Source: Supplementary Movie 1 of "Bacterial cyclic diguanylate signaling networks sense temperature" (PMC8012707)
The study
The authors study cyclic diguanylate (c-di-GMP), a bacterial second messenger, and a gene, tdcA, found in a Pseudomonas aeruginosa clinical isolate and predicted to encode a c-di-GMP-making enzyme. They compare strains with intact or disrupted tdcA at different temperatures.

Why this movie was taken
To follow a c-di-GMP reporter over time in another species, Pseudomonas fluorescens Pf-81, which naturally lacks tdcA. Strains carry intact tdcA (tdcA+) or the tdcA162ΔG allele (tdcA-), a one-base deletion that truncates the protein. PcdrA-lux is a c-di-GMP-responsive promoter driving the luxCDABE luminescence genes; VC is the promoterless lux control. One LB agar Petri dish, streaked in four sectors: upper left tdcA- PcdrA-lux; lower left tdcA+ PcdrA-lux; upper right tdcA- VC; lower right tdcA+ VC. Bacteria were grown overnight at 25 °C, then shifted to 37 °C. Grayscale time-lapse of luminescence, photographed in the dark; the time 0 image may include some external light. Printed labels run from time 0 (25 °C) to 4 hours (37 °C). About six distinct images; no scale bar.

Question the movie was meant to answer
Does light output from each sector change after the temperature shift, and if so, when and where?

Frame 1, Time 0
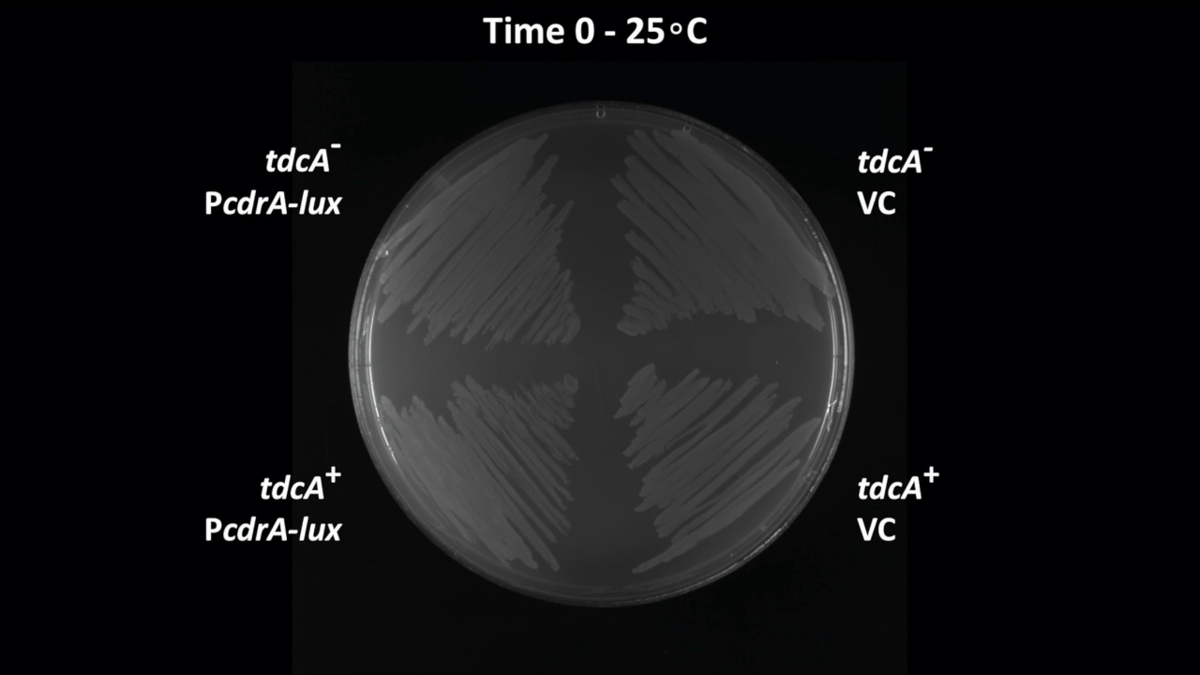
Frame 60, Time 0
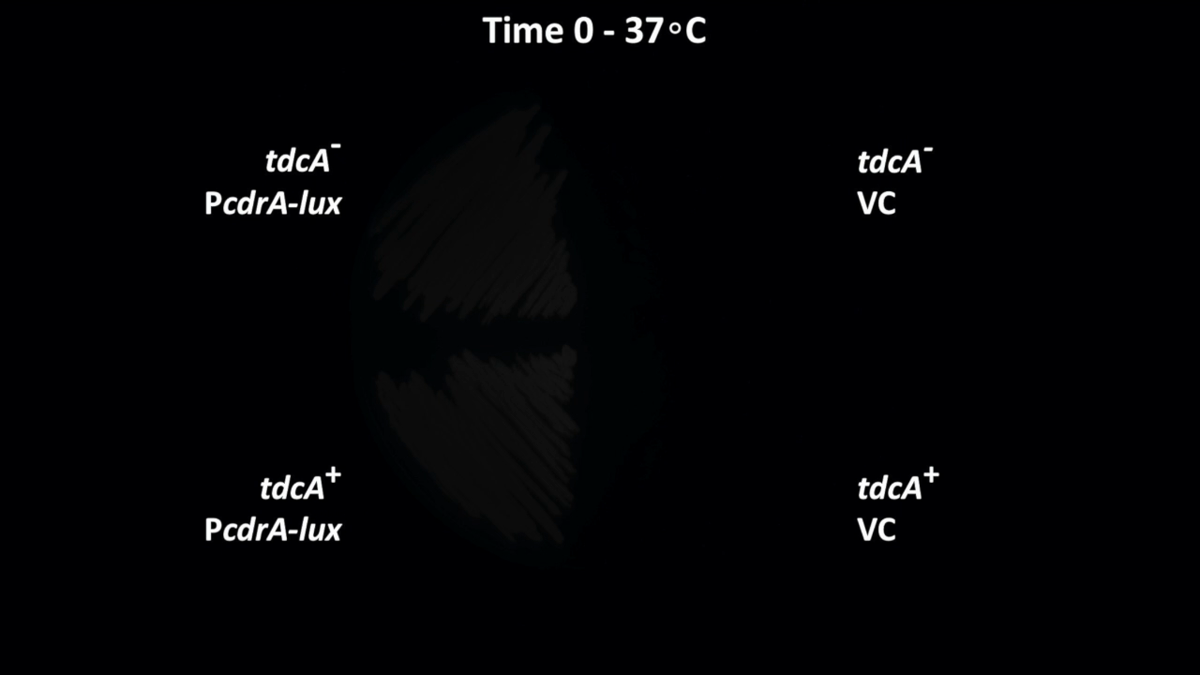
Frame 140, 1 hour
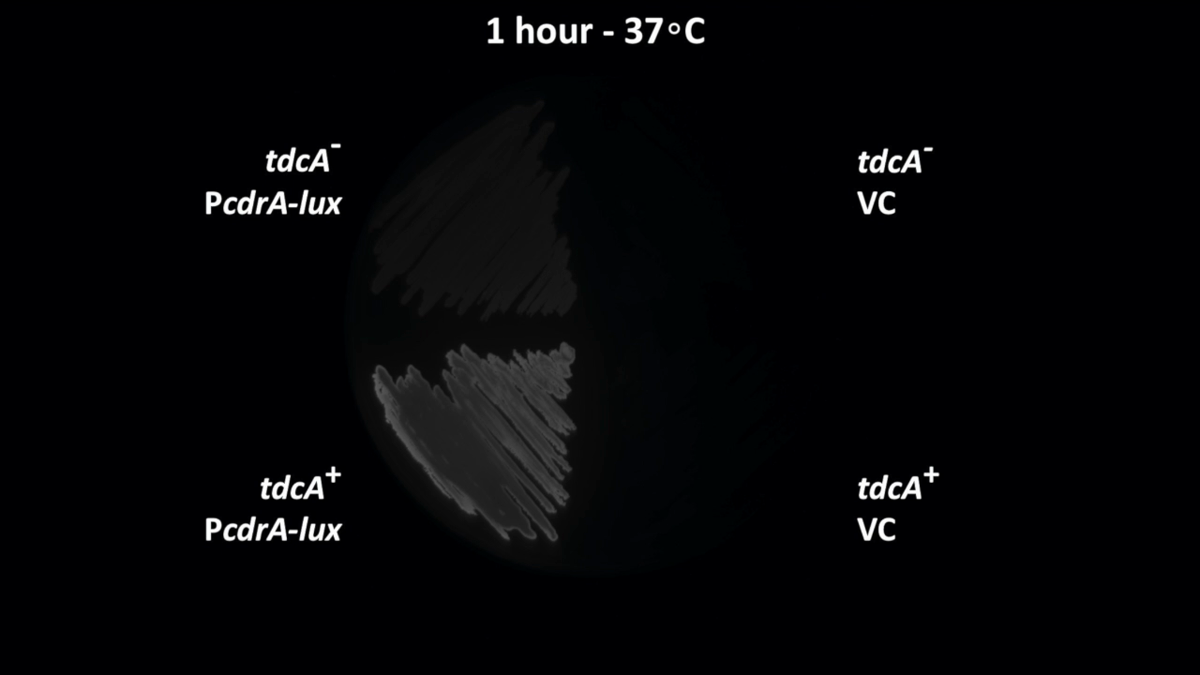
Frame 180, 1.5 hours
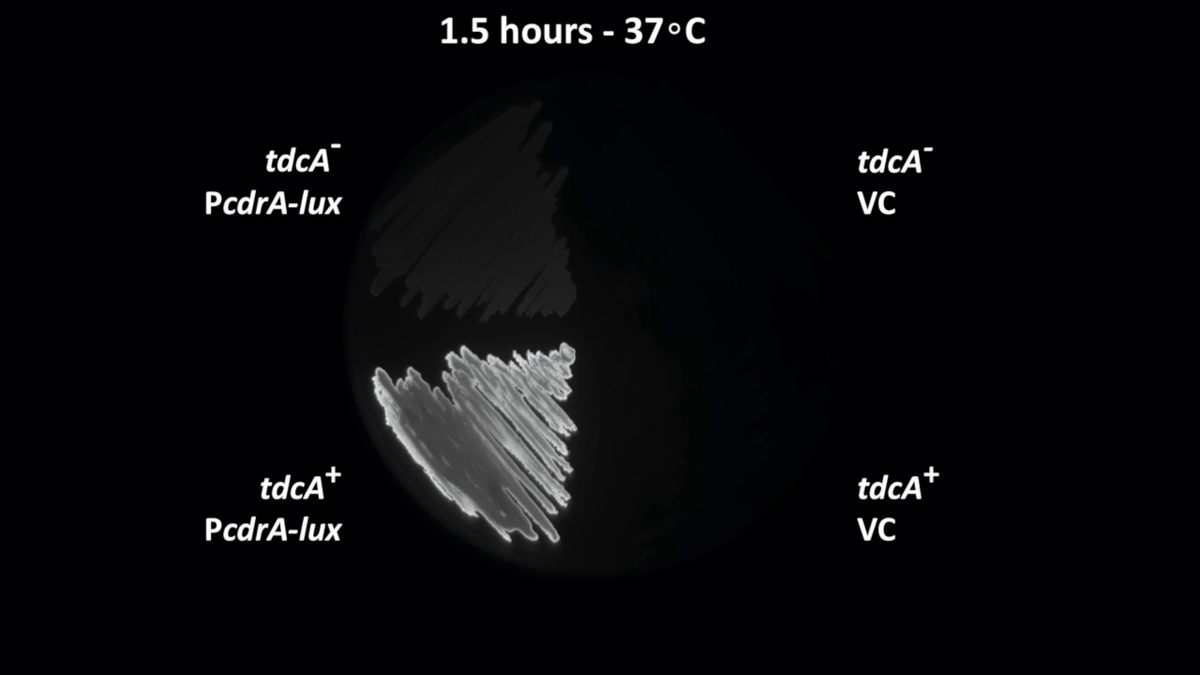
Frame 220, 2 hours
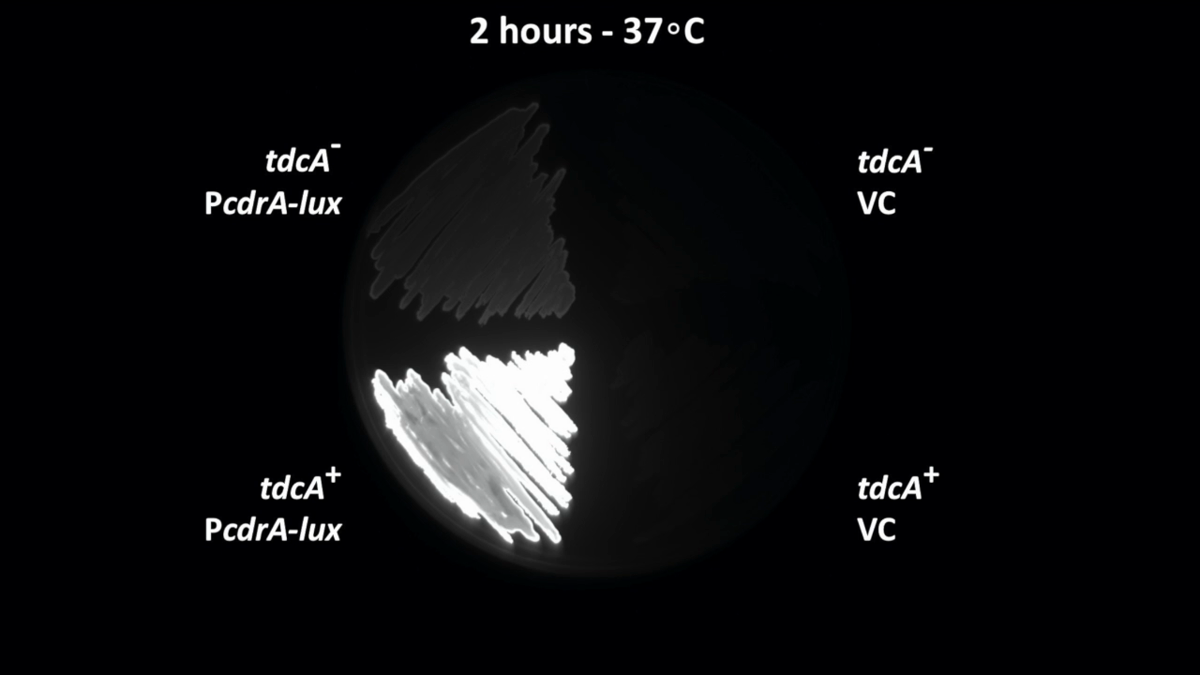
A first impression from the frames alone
Bright margins appear only with induction, so edge cells may differ in new expression and not just in oxygen for existing luciferase. Seen: at the 37 °C baseline both reporter lawns glow weakly without a clear bright outline. By 1 to 1.5 hours the tdcA+ margins and thin streaks strongly outshine the dense interior, while the tdcA- lawn on the same plate still has little outline. Inference: if oxygen simply limited luciferase already present, edges should stand out at baseline and in both strains. Their absence suggests that edge cells respond faster by making more luciferase or more c-di-GMP, or that TdcA works best in a certain physiological state. Alternatives are that faster respiration at 37 °C makes the interior oxygen-limited only once light demand is high, or that the baseline was too dim to resolve an outline. Established: bacterial luciferase needs oxygen and reduced flavin, so light alone cannot separate these.

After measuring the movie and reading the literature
Lawn edges glow brighter after warming
On one plate of light-reporting bacteria, warming made the lawn with the heat-sensing enzyme brighten first at edges and thin streaks, most strongly beside its dense part, while the control lawn gained a weaker, narrower rim only after 2 hours.

The cause is not tested here: there is no constitutive lux lawn, oxygen manipulation or independent c-di-GMP sensor, and only one plate.

On it, Pseudomonas fluorescens lawns grown at 25 °C were moved to 37 °C. Two carry a light reporter for c-di-GMP, one with heat-activated TdcA and one with its truncated allele.

The observation holds. At baseline neither lawn has a bright rim (0 of 12 margin blocks above 1.15 in each). In tdcA+ the margin-to-interior ratio rises from 0.99 to 1.06, 1.29 and 1.52 at 0.5, 1 and 1.5 h, exceeding 1.15 at 417 of 503 positions and 11 of 12 blocks by 1.5 h. In tdcA- it stays at 1.02, with 0 of 12 blocks. A 1.3-fold rim added to the dim baseline would have been visible; one under about 15% might not.

Three results narrow the claim. First, the strong rim (2.0-3.0) occupies 5 of 12 tdcA+ blocks, beside dense growth; elsewhere it is 1.14-1.54. Edge cells lead by 13-34 min in those five blocks, but only 0-9 min in the other seven, below the spacing of the stills. Second, streaks near the plate centre were already brighter at baseline. Third, tdcA- later forms its own narrower rim, in 11 of 12 blocks at 2 h and 12 of 12 at 4 h. A rim does not require TdcA; in this pair the tdcA+ lawn had it earlier and broader. The vector lawns could not settle the stray-light question, though the tdcA- rim also appears on the side away from the bright lawn.

Oxygen limiting luciferase already present, or warmth alone, predicts an early tdcA- rim, which is absent. A simple brightness ceiling fits poorly, because dense tdcA+ cells kept doubling to 156 grey levels by 2 h. The best reading, an inference, is that margin cells make new reporter sooner. Oxygen restricting the depth of the glowing layer as luciferase accumulates remains a serious rival. Edge-specific c-di-GMP has no direct support, and purified TdcA shows no heme or flavin signature.

The paper's searched text does not mention rims and calls tdcA- dark; Figures 1-4 do not show this plate. The principle is known: in lux P. fluorescens, oxygen-poor interiors fail to induce lux, and induced GFP in P. aeruginosa biofilm lies in a surface band. What remains is a timed, side-by-side example of a familiar effect.

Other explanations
1. Oxygen or reduced-flavin limitation of light emission that develops as luciferase accumulates (0.30). For: P. fluorescens lux light is known to be oxygen-limited; the strong rim is only beside dense growth (5 of 12 blocks). Against: tdcA- shows a rim in 12 of 12 blocks at 4 h with interior about 39 and edge 76, while dense tdcA+ interior reached 156 at 2 h, so high light demand is not required. Not excluded: oxygen may limit the depth of the glowing layer without a ceiling.
2. Oxygen limiting luciferase already present, or warmth alone raising respiration (0.05). Against: flat baseline, and 0 of 12 tdcA- blocks at 1.5 h. A TdcA-dependent respiration change is untested.
3. Edge-specific c-di-GMP or TdcA activity (0.07). For: tdcA+ rim earlier and broader. Against: tdcA- also forms a rim. Supplementary Fig. 6 (viewed) shows no heme or flavin signature in purified TdcA, so no support for such an oxygen or redox cofactor.
4. Optics, stray light, clipping, display (0.03). Against: no clipping through 1.5 h; tdcA- outer arc, away from the bright lawn, has the same rim. The VC check is inconclusive: at 4 h a local-contrast measure gave 99th percentiles 1.40 (VC upper) and 1.82 (VC lower) versus 2.83 for tdcA-, and the VC values are confounded by the stray-light gradient and only 5-9 grey levels.

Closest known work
Nearest: PMC3304127 (opened by passages), review of lux P. fluorescens HK44: interior colonisation is underestimated because oxygen limitation from rapid growth prevents lux gene induction, giving 'dark zones'. Same: species, lux, dark dense interior. Differs: naphthalene/salicylate induction, porous media, no heat shift. Left as new: timing on one agar plate, flat before induction and in a warmed tdcA- lawn until 1.5 h.
PMC2998477 (opened by passages): induced GFP confined to a surface band. Differs: vertical sections, IPTG.
PMC6119863 (opened by passages): E. coli macrocolony outer growth zone has high ribosomal reporter expression. Differs: no lux, no heat shift.
PMC11140670 (opened by passages): c-di-GMP higher along edges of V. cholerae rugose colonies. Differs: species, days, wrinkling.
PMC13101488 (opened by passages): temperature and c-di-GMP in another P. fluorescens; no edge reporter result in passages read; that strain does not grow at 37 °C.
PMC522130 (recalled) could not be opened.

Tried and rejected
Fixed-mask distance profiles were shifted by plate rotation; replaced by registration and line profiles. Registration to the external-light image failed (correlation 0.14), so density correlations from it are dropped, as are baseline-versus-fold correlations, which share a term. Lawn spreading: steepest-rise position did not move, but images had been registered on lawn features, so the test is weak. tdcA+ at 2 and 4 h dropped for clipping. The lead time first stated as 'up to half an hour' for the dense middle came from the outer arc and is now narrowed to 5 of 12 blocks. The earlier statement that VC lawns show no rim is withdrawn: spot scans show none clearly, but the area measure is inconclusive.

